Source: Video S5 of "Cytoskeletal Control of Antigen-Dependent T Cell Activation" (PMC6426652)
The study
The authors put Jurkat T cells carrying one defined T cell receptor (1G4) onto antigen-coated surfaces, and measure actin movement and the forces the cells exert through the receptor, with and without drugs that act on the cytoskeleton.

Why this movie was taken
It is one of the drug tests during traction force microscopy. A 1G4 Jurkat T cell sits on a soft 3 kPa polyacrylamide gel coated with the peptide-MHC antigen HLA-9V. Left: actin (green, actin-SNAP labelled with SNAP-Cell-505). Right: 40 nm red fluorescent beads at the top of the gel, apparently the same field; a bead moves when the gel under it is pulled. Y27632 (100 µm­olar; inhibits ROCK and so myosin-II contractility) is added after a stable contact has formed; the label "Y27632" is in the last frame, the exact time of addition is not stated. Confocal. The printed clock runs from 4.2 to 424.0 s, about 2.1 s per frame (the caption says 2 s and 337 s in total). Scale bar 5 µm.

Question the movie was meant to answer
Do the actin in the cell and the movement of the beads change after Y27632 is added, and if so how?

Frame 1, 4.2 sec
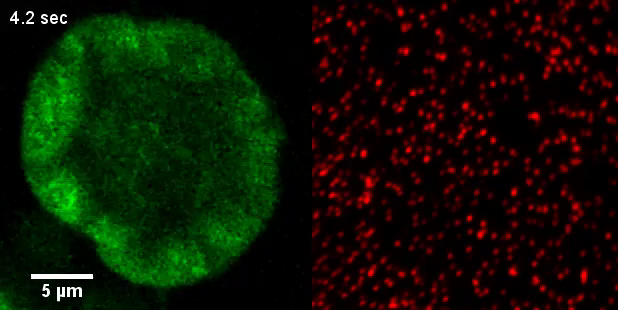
The T cell has already spread on the antigen and built an actin-rich synapse: its contact is about 20 µm across, with actin-SNAP concentrated in a peripheral band a few micrometres wide around an actin-poor centre. In T cell synapses generally, Arp2/3 complex-driven polymerisation at the rim pushes against the membrane and sends the network flowing inward. Further in, myosin-II gathers filaments into contractile arcs. Receptors bound to HLA-9V couple to this moving network, so the cell can pull the soft gel inward through its antigen bonds.

Here the band is uneven, with denser patches along one flank and beside a shallow indentation of the edge, which suggests that assembly or retention of actin varies locally around the rim. The central depletion fits the cleared centre of a mature synapse. No distinct arcs are resolved, so the frame does not show where myosin is acting.

The beads report the gel's position, but one frame without a relaxed reference cannot reveal force. Y27632 will test how much of the pulling needs ROCK-driven myosin-II contraction. If myosin dominates, the beads should relax outward and move less; if polymerisation-driven flow carries much of the load, some movement should persist. This is presumably the pre-drug state.

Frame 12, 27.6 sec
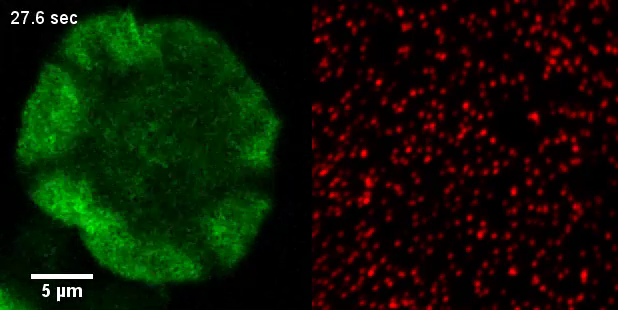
The T cell is reorganising its peripheral actin from a nearly continuous band into separate lamellipodial sectors, while the contact stays spread. Actin-poor clefts deepen progressively through the band on both flanks and near the lower margin, becoming distinct over about 10-20 s. Meanwhile, the two dense patches beside the indentation join into one, so actin is being redistributed rather than lost all round the rim. Within the sectors, actin texture streams inward from the edge at about 0.07 µm/s, as expected of retrograde flow.

Seconds-scale change fits a fast-turning-over, probably Arp2/3-branched network: where nucleation pauses, inward flow and disassembly would soon empty that sector, while active neighbours keep refilling. Local lifting of the membrane out of the confocal plane could also darken the clefts, particularly where the edge draws in on the flank opposite the indentation.

Most beads stay put, but a few start out pulled inward and spring back by about 0.1-0.25 µm within some 4 s, chiefly just inside the lower rim between 6 and 13 s. Beads away from the cell do not, so the T cell is loading the gel at single spots and losing its grip there. Without a known addition time, neither the clefts nor these slips can be assigned to Y27632.

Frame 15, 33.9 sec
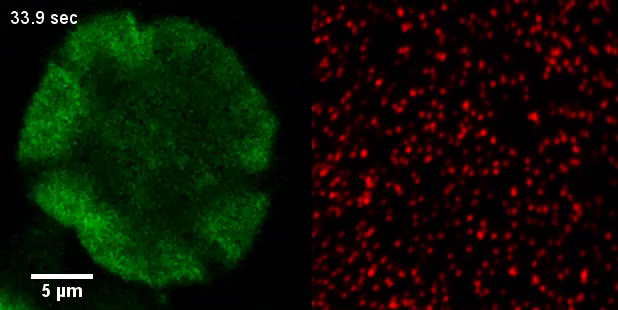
The T cell is holding the sectored actin pattern rather than breaking it up further. The main clefts on both flanks and near the lower margin stay in nearly the same places for about 6 s, and the contact remains spread. If actin turns over within seconds here, as expected for a lamellipodial network, stable sectors would require assembly to continue inside them while it stays low in the clefts, perhaps because nucleation or membrane-gel contact is locally reduced.

The rim is still adjusting on a smaller scale: in the upper sector, two neighbouring lobes blend into a more continuous patch, so a shallow gap can refill while deeper ones persist. The patch beside the indentation looks weaker in the last frame, but the whole contact and the neighbouring cell dim together in that frame while the beads stay sharp, so this is probably an imaging change rather than local actin loss.

The beads show no outward rebound and none jumps, so there is no sign yet of the relaxation expected if Y27632 had released a large myosin-driven load.

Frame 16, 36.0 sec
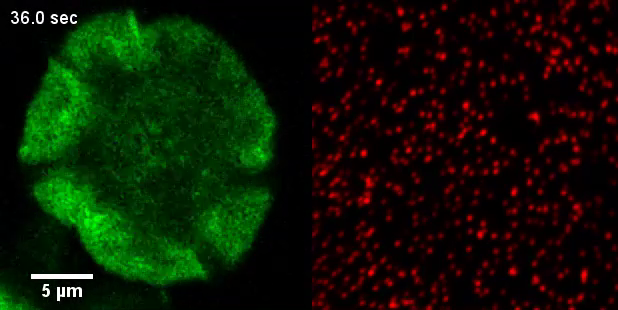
The T cell keeps its sectored actin network essentially unchanged over these 2 s. Actin-SNAP returns to full strength in the patch beside the indentation, but the whole contact brightens by about 40% at once, and the neighbouring cell brightens with it. A shared gain this fast is an imaging change rather than new polymerisation, so the patch's earlier weakening was not local actin loss.

At the higher signal, the clefts on both flanks and near the lower margin remain actin-poor beside crisp sector edges, so dimming did not create them. At the upper margin, a narrow actin-rich ridge lines a seam between neighbouring lobes. It could be a filament bundle or a membrane fold where two lamellipodial sectors meet. The seam also makes the gap refilling I described there less certain.

No bead moves by as much as 0.1 µm, so there is no detectable release of traction and nothing to attribute to Y27632.

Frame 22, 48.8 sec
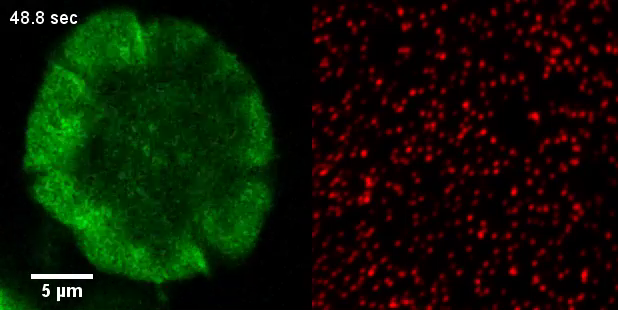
The T cell is closing its clefts and knitting the sectors back toward a continuous peripheral band. On the indented flank, actin-SNAP progressively bridges the gap over about 12 s, leaving a short notch at the rim. The clefts on the opposite flank and lower margin also narrow, the latter least completely. The sharp sector corner at the indented flank's cleft draws in, smoothing the contact edge there. The dense patch beside the indentation fades into its surroundings, although slight overall dimming makes net actin loss uncertain.

The persistence I noted earlier was therefore only a pause: these sectors form and heal within tens of seconds, as expected of a rapidly turning-over network. Because the indented-flank cleft fills while its rim notch remains, actin probably spreads sideways from neighbouring sectors, or lifted membrane settles back onto the gel, rather than filling solely by inward flow from that stretch of edge.

Only one bead, at the lower rim, is drawn inward, by about 0.1 µm near 45 s. The repair therefore brings no large change in traction, and nothing yet identifies a Y27632 effect.

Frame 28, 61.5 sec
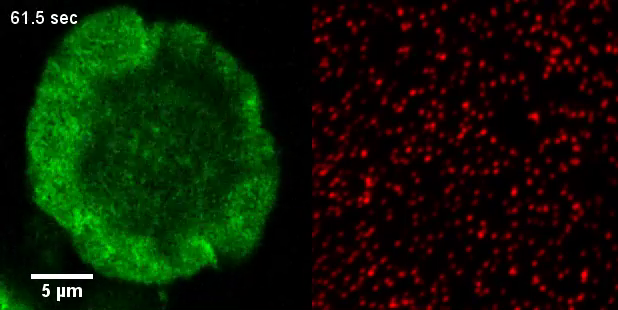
The T cell largely completes its repair on the indented flank, where the cleft and its rim notch are gone by about 55 s and actin-SNAP forms a broad, continuous band. The opposite flank lags: its cleft fills only in the last few seconds, as the contact edge there bulges slightly outward, and its rim stays thinner and scalloped. Assembly, or close membrane-gel contact, is therefore probably recovering sector by sector.

At the lower margin, the sector's pointed corner advances sideways by about 1 µm into the remaining cleft, with actin concentrated along its leading edge. The lobe beside the upper seam also shifts sideways, leaving a notch. These movements strengthen the case for lateral spread, by polymerisation or a travelling membrane fold; inward flow alone would not carry an edge along the rim.

The centre stays actin-poor with transient puncta. Beneath the lower margin the cell lets go of the gel at one spot and grips it at another: a bead at the rim springs outward by about 0.1 µm near 51 s, and one nearby is pulled inward by about 0.15 µm near 55 s. Traction is thus local and changes within seconds, with no general release that would mark a Y27632 response.

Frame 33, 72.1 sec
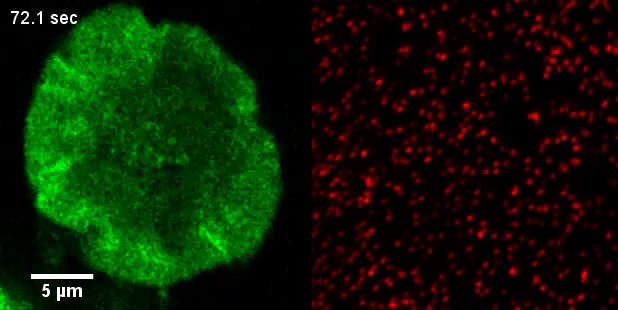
The T cell closes its last large cleft, at the lower margin, and the collision of sectors leaves an actin-rich seam. The sector's corner keeps advancing sideways until about 68 s. By 70 s actin-SNAP lies on both sides of its former leading edge, which persists as a straight, oblique ridge inside the band. This supports my earlier idea that ridges mark where lamellipodial sectors meet, though overlapping membrane and bundled filaments remain hard to separate.

The opposite flank catches up: its lower sector becomes broad and bulges slightly outward, leaving a distinct notch above it. Meanwhile, the previously smooth indented flank develops two similar oblique ridges from about 66 s, one ending at a small step in the edge. Healed sectors are therefore probably buckling or dividing again, so remodelling is cycling around the rim.

Central puncta fluctuate without a clear trend. The bead pulled in beneath the lower margin springs back by about 0.15 µm near 66 s, as the cleft there closes, and a bead beneath the top lobe is pulled inward by about 0.2 µm near 68 s. The cell therefore keeps making and losing local grips, without a general traction release or an identifiable Y27632 response.

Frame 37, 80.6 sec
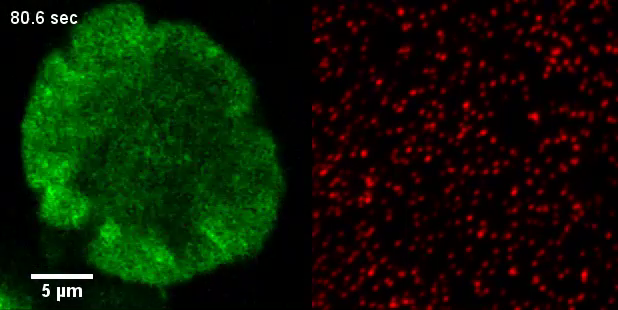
The T cell is splitting its peripheral band again, now between the lower end of the indented flank and the lower margin. From about 74 s, actin-SNAP thins there. By 80 s a cleft roughly 1 µm wide cuts through the band to the actin-poor interior, and the flank's end has rounded into a dense lobe about 4 µm across. In the last 2 s, a second notch separates this lobe from the flank above, near the edge step beside the earlier oblique ridge. The flank's upper ridge also fades as the rim beside it indents. Ridges can therefore precede division as well as mark sector collisions.

Actin stays dense on both sides of the new cleft, which fits a local pause in assembly, or membrane lifting or folding, better than general network loss. Neighbouring rim holds its position or edges slightly outward, so the contact is not collapsing.

The gel is still being pulled in spots: a bead under the opposite flank is drawn inward by about 0.13 µm and snaps back near 78 s, while one beside the new cleft is pulled inward by about 0.1 µm. The split therefore comes with local loading rather than a general release, and cannot be assigned to Y27632.

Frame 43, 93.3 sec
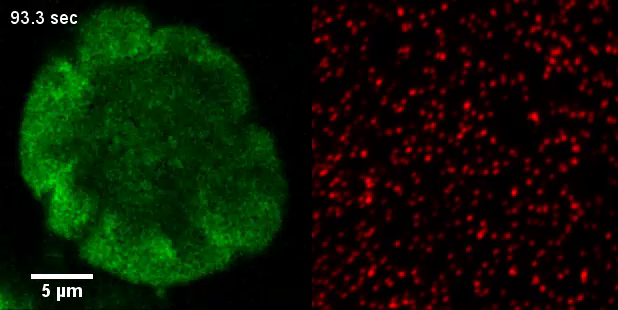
The T cell is closing its newest cleft from both sides while the notch above it deepens. The rounded lobe extends about 1 µm along the rim toward the lower margin, and the lower sector extends a similar distance to meet it, leaving only a narrow actin-poor slit. This again favours sideways spreading of active sectors. Meanwhile, the lobe's outer edge draws inward as the flank above slightly overhangs it. Actin-SNAP stays concentrated where the two join, so the notch probably marks a fold or overlapping sectors rather than lost actin.

Elsewhere, the band thins between the indented flank and the top lobe, giving the flank a sharper inner boundary, and the opposite flank's notch deepens. The lower-margin ridge blurs into its surroundings, so such seams are temporary. Local assembly and membrane contact probably keep shifting around a still-spread rim.

The lower sector pulls harder on the gel as it closes the cleft: the bead beside it moves further inward, and another under the same sector is drawn in by about 0.15 µm. The bead beneath the top lobe, pulled in earlier, springs back by about 0.2 µm near 89 s. Pulling and slipping thus continue sector by sector, with no general release that would identify Y27632.

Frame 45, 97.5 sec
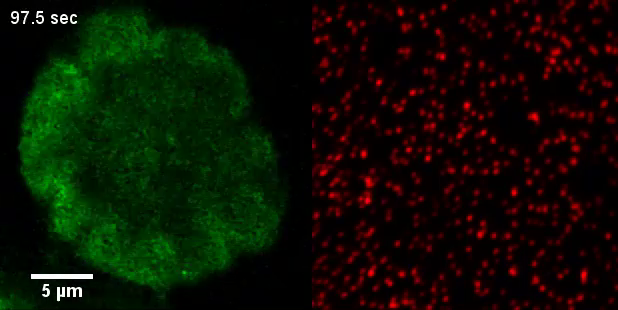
The T cell is sealing its newest cleft and smoothing the notch above it. The lower sector and the rounded lobe now meet along the inner part of the slit, leaving mainly a shallow recess at the rim. The flank's overhang also becomes less pronounced, so the sharp notch relaxes into a gentle step within about 4 s, while actin-SNAP stays concentrated along the join. That speed fits a membrane fold or overlapping edge flattening better than new network filling a gap.

On the opposite flank the notch remains, and the sector above it ends in a narrow point at the edge, so division and repair are still out of step around the rim. Actin-SNAP dims and coarsens across the whole contact in the last frame, and the neighbouring cell dims with it, so I would not read it as depolymerisation.

Beads already pulled in beneath the lower sector stay there, and none moves by more than about 0.1 µm, so neither the sealing nor the dimming comes with traction release.

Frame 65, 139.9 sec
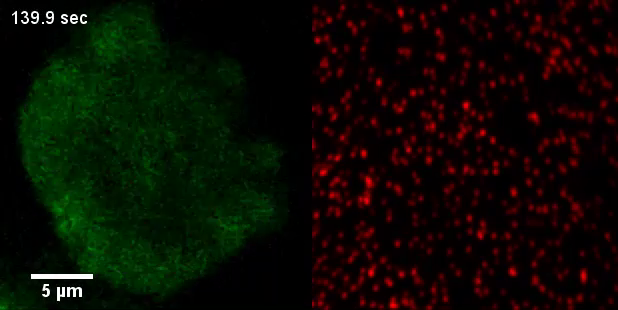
The T cell's rim is becoming asymmetric: the indented flank and lower margin fuse into one smooth band, while the opposite flank loses ground. The last slit between sectors is gone by about 104 s. Opposite, the notch widens and the edge above it retreats by about 2 µm, leaving narrow actin-containing lobes that project from a receding edge, and the top lobe also stands out more sharply. Because this builds up over some 40 s rather than flickering, it probably reflects local retraction or peeling, with assembly or adhesion failing between the lobes. A faint actin patch also forms in the cleared centre from about 108 s.

The contrast between band and centre falls, most after about 134 s, but the whole contact dims and the beads soften then, so focus contributes. A brief haze in the bead channel near 134 s might mark a disturbance such as drug addition, but this is a guess.

The cell now pulls visibly on the gel. Beads beneath the lower margin are drawn inward by about 0.3 µm, one of them after springing back by 0.2 µm near 104 s, and a bead under the receding edge is held about 0.2 µm inward. The retracting flank therefore still drags its antigen bonds with it, while the lower band loads the gel slowly and loses its grip suddenly.

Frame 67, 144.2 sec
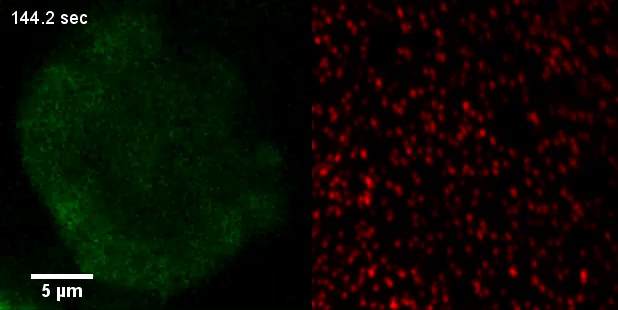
The T cell keeps its contact spread and its asymmetric outline, but actin-SNAP dims sharply across the whole synapse within about 2 s and stays low. The short filament-like features inside the contact fade with it, leaving scattered puncta. The fading is strongest in the top lobe and along the receding flank, where the narrow lobes become faint but hold their positions.

Rapid filament disassembly could lower the signal near the gel, but the beads also dim and smear, most clearly toward the same upper and receding side. A shifted or tilted focal plane therefore explains much of the loss. Y27632 could also remove myosin-organised filaments, but ROCK inhibition would not be expected to erase the branched rim network this fast, and the peripheral band is still recognisable.

Almost all beads hold their positions; only one, at the lower rim, springs outward, by about 0.3 µm. Such single slips happened earlier too, so this is not a general traction release. The dimming could mark a disturbance during drug addition, though that remains a guess.

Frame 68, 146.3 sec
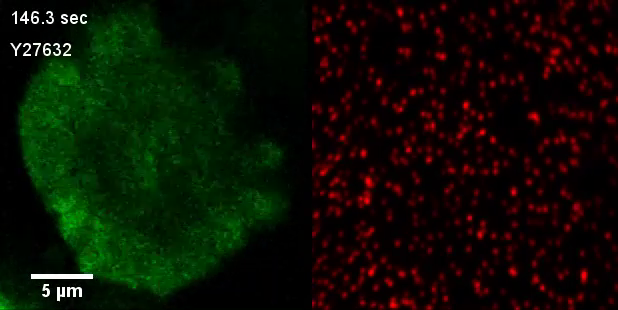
The T cell still has its actin network, and this is probably the moment it first meets Y27632: the label appears here, as actin-SNAP brightens across the whole contact within about 2 s. The beads sharpen at the same time, so the previous dimming was mainly a focus disturbance, perhaps from adding the drug, rather than filament disassembly. A diffuse signal also appears outside the cell beside the receding flank, which fits fluid being stirred. If the label marks the addition, the sector cycling and the retreat of the flank opposite the indentation belong to the untreated cell.

That asymmetry remains: the indented flank and lower margin form a broad band, while narrow lobes still project from the receding edge. The faint elongated actin patch in the otherwise actin-poor centre was there before the disturbance, so the drug did not start it.

One bead beneath the lower margin springs outward by about 0.3 µm, but another stays pulled in by about 0.5 µm, so the cell keeps its load through the disturbance. This does not yet argue against myosin-driven traction, since Y27632 must enter the cell, and myosin light chain must then lose phosphate, probably over tens of seconds or longer.

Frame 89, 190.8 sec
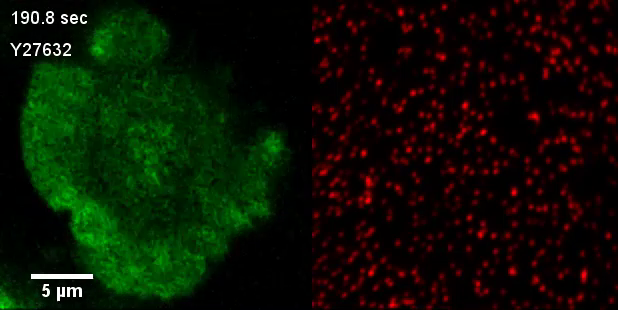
The T cell keeps its contact spread over the first 45 s after the Y27632 label, but its rim divides into more separate lobes while actin builds up in the formerly cleared centre. The faint elongated patch grows from about 150 s into a mottled cluster several micrometres across. It still stands out when the whole cell dims near 176 s, so focus alone is unlikely to explain it. Weaker myosin-driven clearance could let actin accumulate there, though the patch predates the label.

From about 161 s, the lower end of the indented flank draws inward into a deepening step, with a dense, rounded lobe below it. The top lobe rounds up behind an actin-poor neck. Opposite, the two narrow lobes join as the edge above them fades. Similar division occurred before the label, so Y27632 may amplify it but need not cause it. Rim actin still flows inward at about 0.06 µm/s.

The cell also keeps pulling: a bead beneath the joined lobes is drawn inward by about 0.3 µm from 165 s and held, and one nearby is pulled in and snaps back by 0.2 µm near 184 s. A bead left behind by the receding edge is released near 155 s. Loading and slipping therefore do not need full ROCK activity, unless inhibition is still incomplete.

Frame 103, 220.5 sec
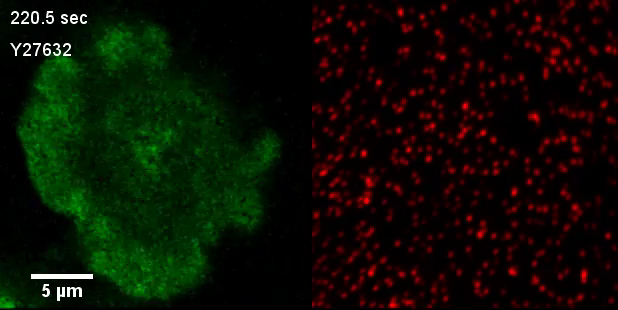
The T cell keeps most of its contact about 75 s after the Y27632 label, and its grip on the gel still builds and fails. Beneath the lower lobe, a bead held about 0.5 µm inward since before the label snaps back near 201 s. A second is pulled inward by about 0.35 µm and lets go near 210 s, and the one held under the opposite flank's lobes is released near 214 s. Each return takes a few seconds and stays local, so these are slips of single grips rather than the smooth, general relaxation expected if the drug drained a myosin load.

The lobe below the indented flank's step narrows as its outer edge draws inward by roughly 1 µm, turning the step into a broader concavity. The whole contact dims from about 206 s, but the neighbouring cell dims with it, so this is not evidence of actin loss.

The rim remains active: the top lobe develops a notch, the indented flank's upper end pinches, and small serrations on the opposite flank merge into a lobe set off by a deeper notch. Branched assembly therefore probably continues, as expected if ROCK is not its main driver. The central cluster draws together but keeps its area and contrast, so the centre is not steadily filling.

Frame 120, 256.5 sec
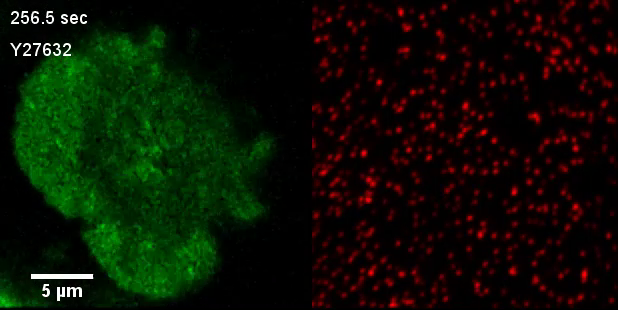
The T cell is broadening its actin band on the indented flank about 110 s after the Y27632 label. The edge advances there by roughly 0.5-1 µm, and the gap to the top lobe fills by about 250 s. Streaks in the band keep moving inward at about 0.06 µm/s. Rim assembly, probably Arp2/3-driven, therefore continues under the drug.

The change is uneven. The flank's lower end spreads along the rim, turning the broad concavity into a sharp notch, while the lower margin rounds into a lobe that extends about 1 µm toward the opposite flank. There, the narrow lobes stay thin and faint. Weaker contractile coupling could let sectors behave more independently, but similar division preceded the label.

The compact central patch loosens into mottled clusters, and the surrounding interior gains signal. Much of this follows a brightening shared with the neighbouring cell, so impaired myosin-driven clearance remains only possible.

The strongest pull yet occurs under the drug: the bead beneath the lower lobe that slipped earlier is loaded again from about 220 s, travels almost 0.6 µm inward and snaps back near 246 s. At a speed of a few hundredths of a micrometre per second, it nearly keeps up with the actin, so the flowing network probably drags it until the bonds fail.

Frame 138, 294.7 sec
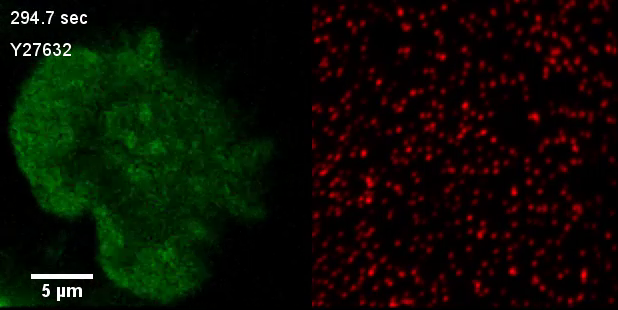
The T cell is losing ground at its lower margin while still advancing on the indented flank, about 150 s after the Y27632 label. The notch between them briefly softens near 263 s, then deepens as the lower lobe's near side draws inward by about 1 µm and the flank's end rounds off. From about 282 s actin-SNAP thins in the arm that had extended toward the opposite flank, leaving a small isolated patch, and the edge there recedes, so that earlier extension was temporary.

The flank's edge meanwhile creeps outward by almost 0.5 µm, so some rim assembly probably continues. Retraction with ROCK inhibited could come from membrane tension where assembly or adhesion fails, or from residual contractility.

An actin-poor zone clears between the flank's band and the scattered central clusters, which argues against steady filling of the interior. The late dimming is cell-wide and shared by the neighbouring cell, so it does not mean actin loss.

The gel is still loaded in spots: a bead at the lower lobe's rim is pulled inward by about 0.3 µm and snaps back near 273 s, and two beneath the indented flank's lower half spring back by about 0.13 µm near 265 and 286 s. The T cell therefore goes on gripping and slipping through its antigen bonds, with no general relaxation.

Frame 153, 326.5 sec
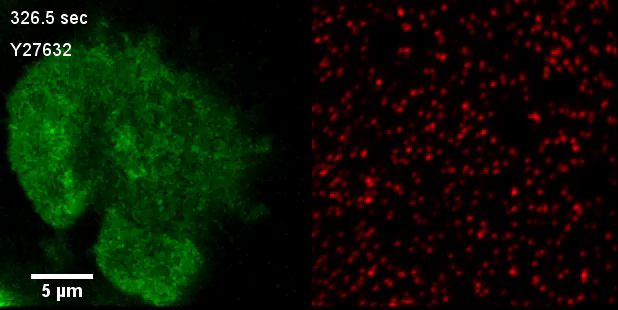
The T cell is concentrating its actin into two distinct sectors, the indented flank and the lower lobe, about 180 s after the Y27632 label. From about 301 s the flank's lower end extends roughly 1 µm along the rim and tapers, while its inner corner draws back and widens the notch. The lower lobe becomes more compact and oval as its narrow near-side arm is absorbed. Continued edge advance, with inward flow still at about 0.05 µm/s, supports assembly persisting under the drug, probably through Arp2/3.

Actin-SNAP strengthens along the flank's inner margin from about 316 s, sharpening its border with the actin-poor zone. Inward flow may be piling up filaments there, or the membrane may be folding; a contact-wide brightening contributes, but cannot explain the local ridge. Two central clusters persist without spreading, so the interior is still not steadily filling.

Opposite, the edge stays thin and ragged, with fine spikes that may be retraction fibres. Bead movements are fewer here: one nearer the centre slips outward by about 0.15 µm near 301 s, and one beneath the flank's lower half by a similar amount near 324 s. Traction is therefore reduced or more evenly held in this half minute, but not gone.

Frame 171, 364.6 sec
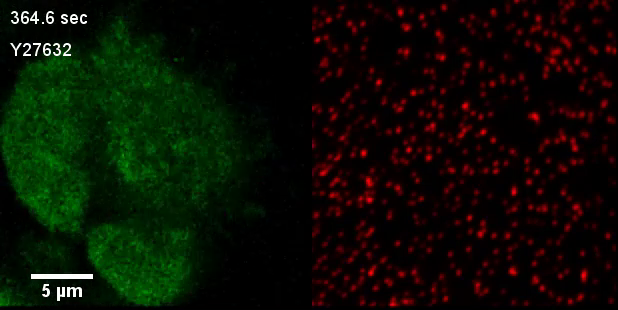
The T cell is isolating its two strongest actin sectors from the interior while pushing them toward each other, about 220 s after the Y27632 label. The indented flank creeps outward by roughly 0.5 µm and its tapered lower end broadens. The lower lobe's near side advances by a similar amount, narrowing the notch between them, while its far side draws in by about 1 µm. Assembly therefore probably continues under ROCK inhibition but stays polarised within each sector.

From about 345 s the lower lobe loses the actin bridge at its inner side, and the actin-poor zone behind the flank extends around it. Turnover without refilling could empty this strip, or membrane there may lift. The central clusters form a curved strip along its border. The flank's inner ridge fades by about 352 s, so any pile-up was temporary.

Opposite, the edge fades and recedes by about 1-2 µm, leaving fine spikes, though late cell-wide dimming exaggerates this. Beneath the advancing indented flank, a bead is drawn slowly inward by about 0.15 µm, and others under the flank and top lobe creep in by about 0.1 µm. The growing sector is therefore loading the gel steadily, with no abrupt release, despite the drug.

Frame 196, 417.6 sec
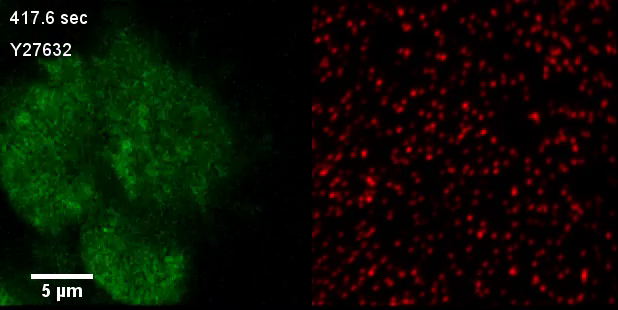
The T cell is shifting its actin balance from the indented flank toward the interior, about 270 s after the Y27632 label. The curved central strip strengthens from about 390 s and is clearest near 409 s, while the flank's band thins into patches with a blurred inner border. Slower myosin-driven clearance could retain actin there, but the strip stays confined along the actin-poor zone, and its late weakening comes with cell-wide dimming.

The rim keeps remodelling. The lower lobe extends its inner corner by about 1 µm and nearly meets the flank, whose tapered end draws back and rounds off. From about 390-400 s the flank's upper edge recedes too, leaving a small separate lobe beside the top lobe. Assembly therefore probably persists under ROCK inhibition, with sectors still advancing and failing independently, much as before the label.

Grips on the gel fail with them. The bead drawn slowly inward beneath the flank's upper part reaches about 0.3 µm and snaps back near 403 s, as the edge there recedes. Others beneath the flank's lower part and the lower lobe spring back by about 0.2 µm near 375 and 386 s. Even this late under Y27632, the T cell still loads the gel and loses hold of it one site at a time.

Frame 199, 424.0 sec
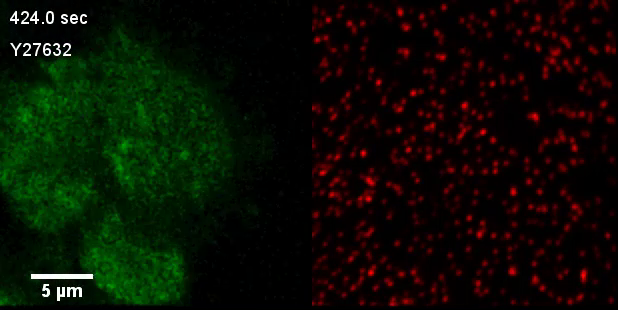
The T cell ends the movie about 280 s after the Y27632 label with its contact still spread and its sectored actin network essentially unchanged over the last 6 s. The curved central strip stays in place along the actin-poor zone, so it is a persistent local structure rather than the start of general filling of the interior. The lower lobe's inner corner thins to a faint spur, suggesting that its approach to the flank has stalled, although flicker in actin-SNAP makes this uncertain.

No bead moves by more than 0.1 µm in these seconds. Over the minutes since the label, however, beads beneath the rim were repeatedly pulled inward and let go, as they were before it. The cell therefore sustains its spread contact, rim assembly and local pulling under ROCK inhibition. This fits polymerisation-driven flow carrying much of the load, but does not prove it: inhibition may be incomplete, and steady tension that never slips cannot be seen without a relaxed reference.

